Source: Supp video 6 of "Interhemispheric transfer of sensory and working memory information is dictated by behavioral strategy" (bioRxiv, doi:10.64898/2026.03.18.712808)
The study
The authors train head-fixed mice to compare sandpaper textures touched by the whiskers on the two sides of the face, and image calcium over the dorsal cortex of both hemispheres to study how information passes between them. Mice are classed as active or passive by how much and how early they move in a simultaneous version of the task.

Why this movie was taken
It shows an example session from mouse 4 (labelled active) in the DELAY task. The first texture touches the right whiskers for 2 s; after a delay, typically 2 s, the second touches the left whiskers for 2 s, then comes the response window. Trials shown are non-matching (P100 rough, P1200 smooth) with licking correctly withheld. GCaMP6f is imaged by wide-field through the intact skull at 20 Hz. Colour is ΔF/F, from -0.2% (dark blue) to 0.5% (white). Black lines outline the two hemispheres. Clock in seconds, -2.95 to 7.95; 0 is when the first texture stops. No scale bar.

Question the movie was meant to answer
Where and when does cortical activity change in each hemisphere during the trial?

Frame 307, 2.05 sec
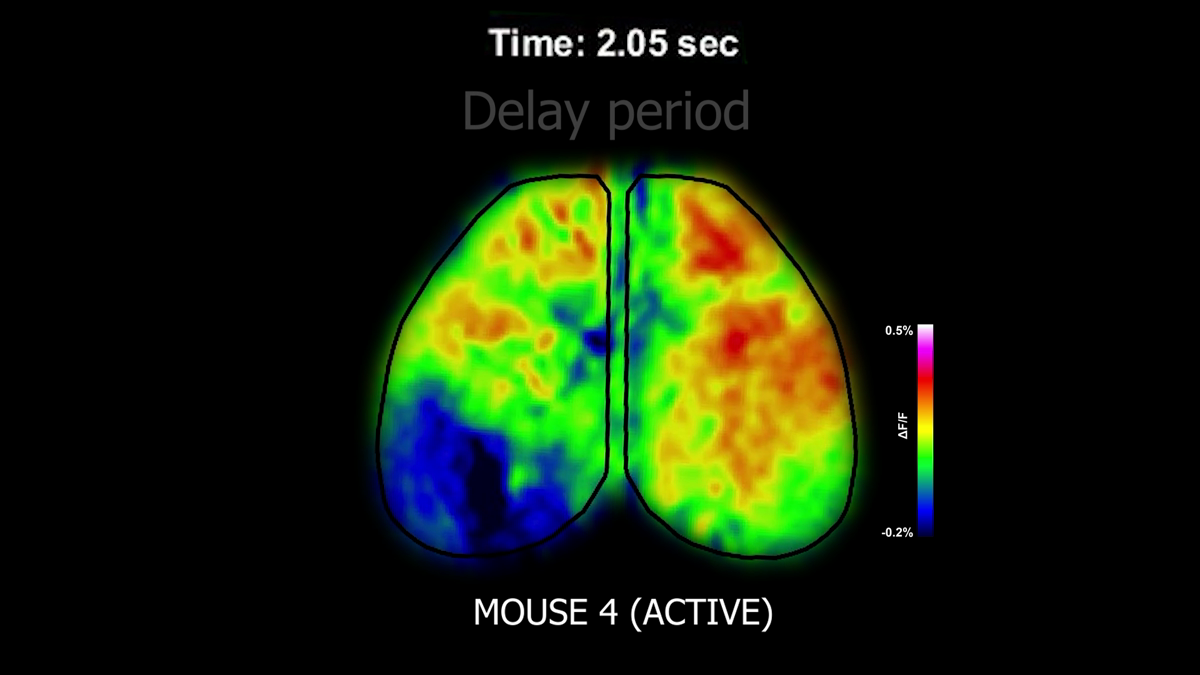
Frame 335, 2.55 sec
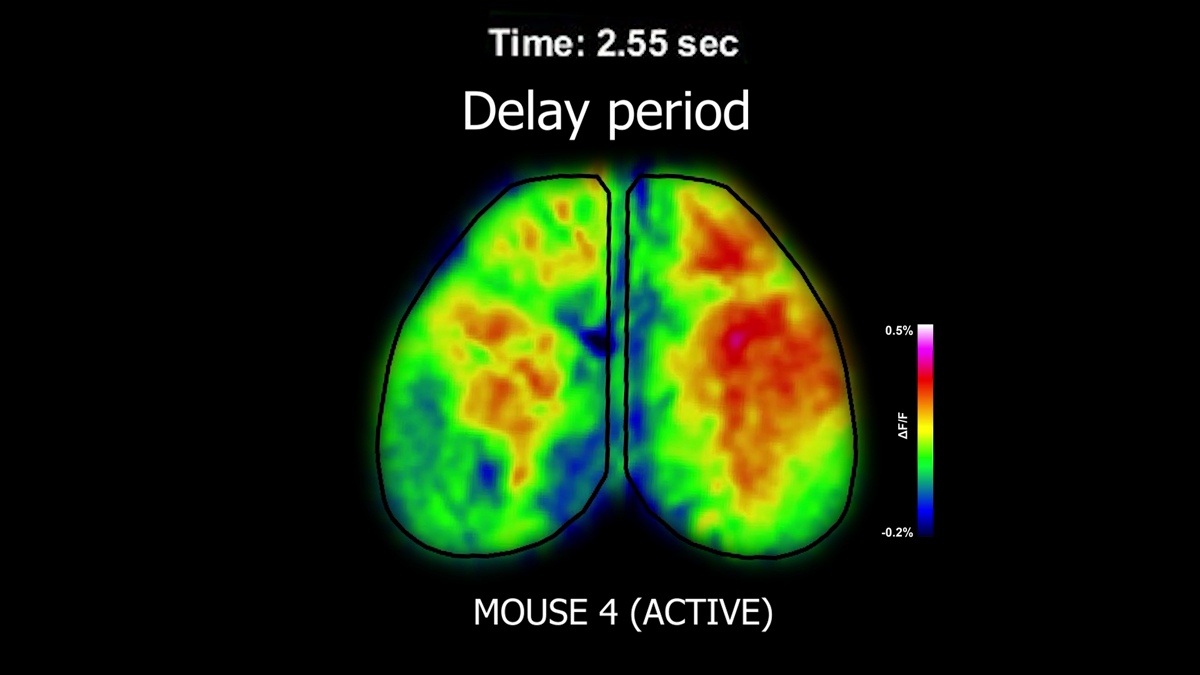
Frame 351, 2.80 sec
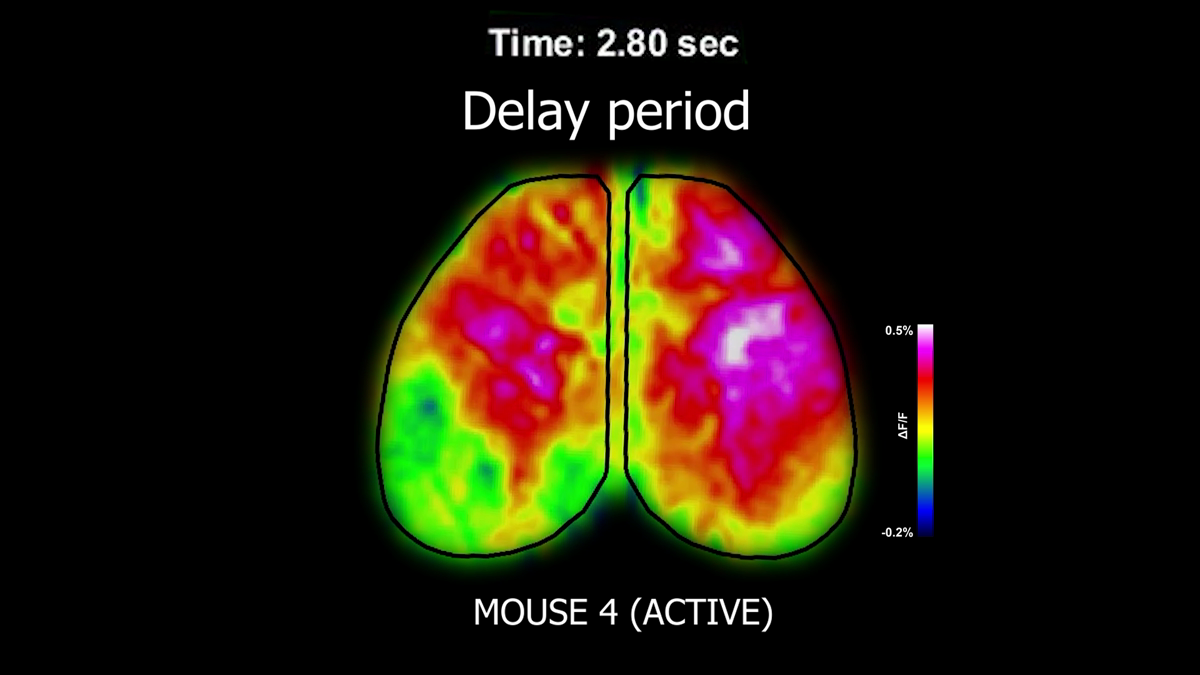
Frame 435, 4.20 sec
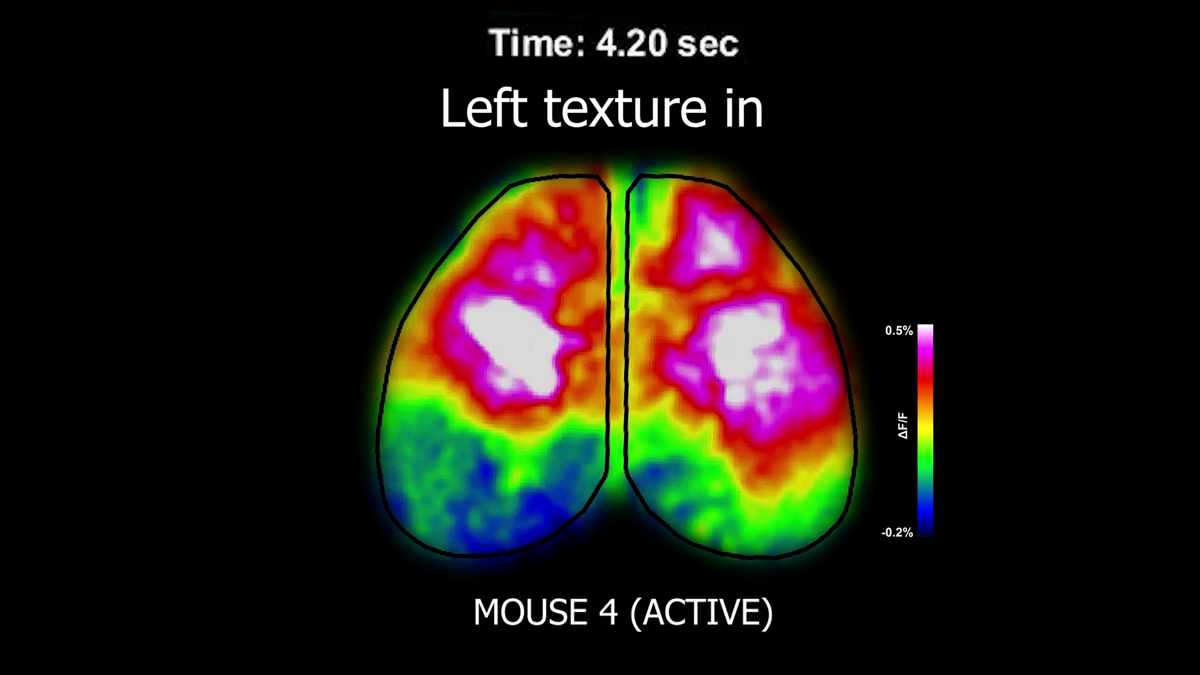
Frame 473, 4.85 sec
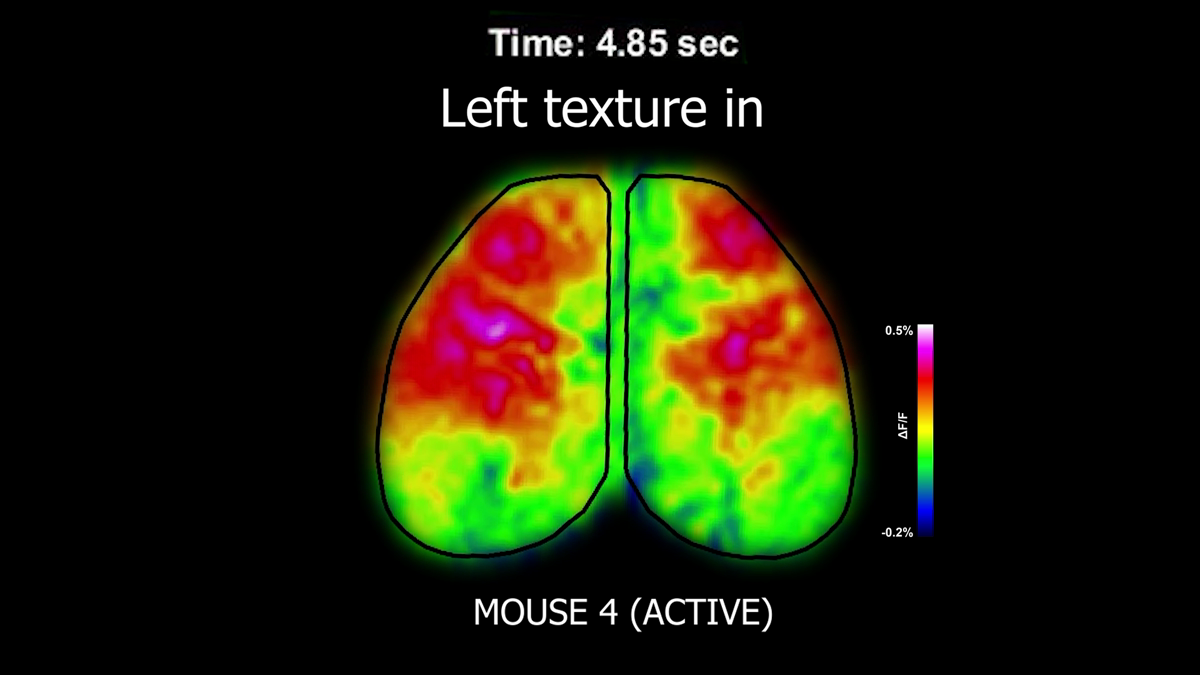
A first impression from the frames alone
The largest activation of the trial builds in the delay, before the second touch, and exceeds the first-touch response. Frames: from about 2.65 s calcium climbs on both sides. By 3.55-3.85 s most frontal, medial and sensorimotor cortex exceeds the 0.5% scale limit, whereas only small patches did so around the first touch. The rise before the first touch was much weaker (about 0.3%). Inference: if approach cues alone drove it, the two approaches should give similar rises, so the excess may reflect preparation to compare, timed expectation, or a larger learned movement when the decision is near. The true peak is hidden by clipping.

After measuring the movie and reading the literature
Cortex-wide delay surge accompanies impatient movement
In one session of one active mouse, the strongest and broadest cortical activity comes during the wait before the second touch, and the paper's own data show this is when this mouse moves most, so the surge is probably largely movement-related, although the movie itself cannot prove it.

While this active mouse waits between two textures, calcium rises over most of its dorsal cortex. That observation stands: in one session, 10 of 12 areas peak higher in the late delay than at first touch, and 47% of left and 66% of right pixels hit the display ceiling, against 6.5% and 0.3% at first touch. Left lateral cortex, around lateral barrel, goes the other way (0.22 vs 0.40%), and left posterior cortex ties. The true peak is clipped.

The decisive test of cause, regressing out movement in the same trials, cannot be done here. The best substitute was mixed. Using the paper's movement curve for this mouse and trial type, read by eye, fits made outside the delay account for right lateral and posterior cortex in the delay, but undershoot frontal and limb areas and badly undershoot the midline (0.17-0.20% predicted, at least 0.49% seen). The curve gives the probability of movement, not its vigour, so this leaves room for stronger movement, preparation or blood flow alike.

I still favour movement, at about 75%. The paper states that active mice move vigorously in the delay, 'resulting in widespread neuronal responses'. In mouse 4 correct-rejection trials, movement probability climbs from about 0.15-0.2 around first touch to about 0.55, then falls from about 3.5 s. Session averages show the delay peak in frontal, limb and medial areas, much larger in Hit trials, which contain more movement. The single passive-mouse activity movie has a focal right posterior rise instead.

Several results cut the other way. Mouse 4 correct-rejection averages rise only slightly despite that movement. Body motion in Video S4 exceeds the pre-touch level in 2 of 4 trials, and passive Video S3 shows a similar direction in 6 of 6, so I discard that measure. Left-side correlations with movement are weak in three areas. The 405 nm control covers one passive mouse, so movement-linked blood flow is not excluded, above all near the midline vessels.

The general result is known. In a delayed whisker task, widespread delay activity was largely ascribed to anticipatory movement, leaving focal frontal activity (PMC8285666); a visual task found widespread bilateral movement-related activity (PMC8324299). The source plots the delay rise (Fig S3b) and names movement as its reason.

Seen: a large, broad, timed delay surge in one session. Untested: its cause. The finding is real, but plotted and given its likely explanation in the source, so interest is low.

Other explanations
1) Preparation to compare, or timed expectation, beyond movement. For: rises before contact; midline, frontal and limb signals exceed the crude movement prediction. Against: confounded with movement; passive mice perform slightly better (Fig 6a) and the one passive movie lacks a broad surge. About 15% as main cause; a smaller contribution is not excluded.
2) Approach cues (sight, sound or early whisker contact). For: there is a rise before first touch too, and the second texture moves in during the delay. Against: the first approach evokes far less; no broad surge in the passive movie. About 5% alone.
3) Haemodynamic or brain-motion signal. For: single 473 nm excitation; the 405 nm control is one passive mouse (Fig S5), so vigorous movement is uncontrolled; the midline, over large vessels, is where the movement prediction fails most. Against: fall within about 0.5 s, and left lateral cortex spared. About 5% as main cause.
4) Display artefact. White is a true ceiling, and unclipped areas rise with it. Rejected as cause.

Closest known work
PMC8285666 (opened, selected passages) is nearest: in a delayed whisker-to-lick task, widespread dorsal delay activity was largely ascribed to preparatory or anticipatory movements, leaving focal frontal (ALM) activity once accounted for. Same: broad delay activation tied to movement in head-fixed mice, wide-field calcium. Differs: one stimulus, action known in the delay, no two-sided comparison. PMC8324299 (opened, selected passages): widespread bilateral activity on go but not no-go trials, starting before movement; visual wheel task. PMC12779545 (not opened, abstract): movement signals across the brain. Left as new: only the two-sided comparison setting and the size relative to first touch in one session, both visible in the source's movie and plots.

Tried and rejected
First colour inversion fitted poorly because the map is dimmer than the colour bar; redone. Clipping, repeated frames and uneven frame-to-clock mapping do not create the surge. Body-camera motion dropped as evidence: mixed in S4 (2 of 4 trials) and not specific, since passive S3 shows the same direction in 6 of 6. Movement prediction from Fig S2b is hand-read and only partly supports movement. Two searches returned nothing relevant.

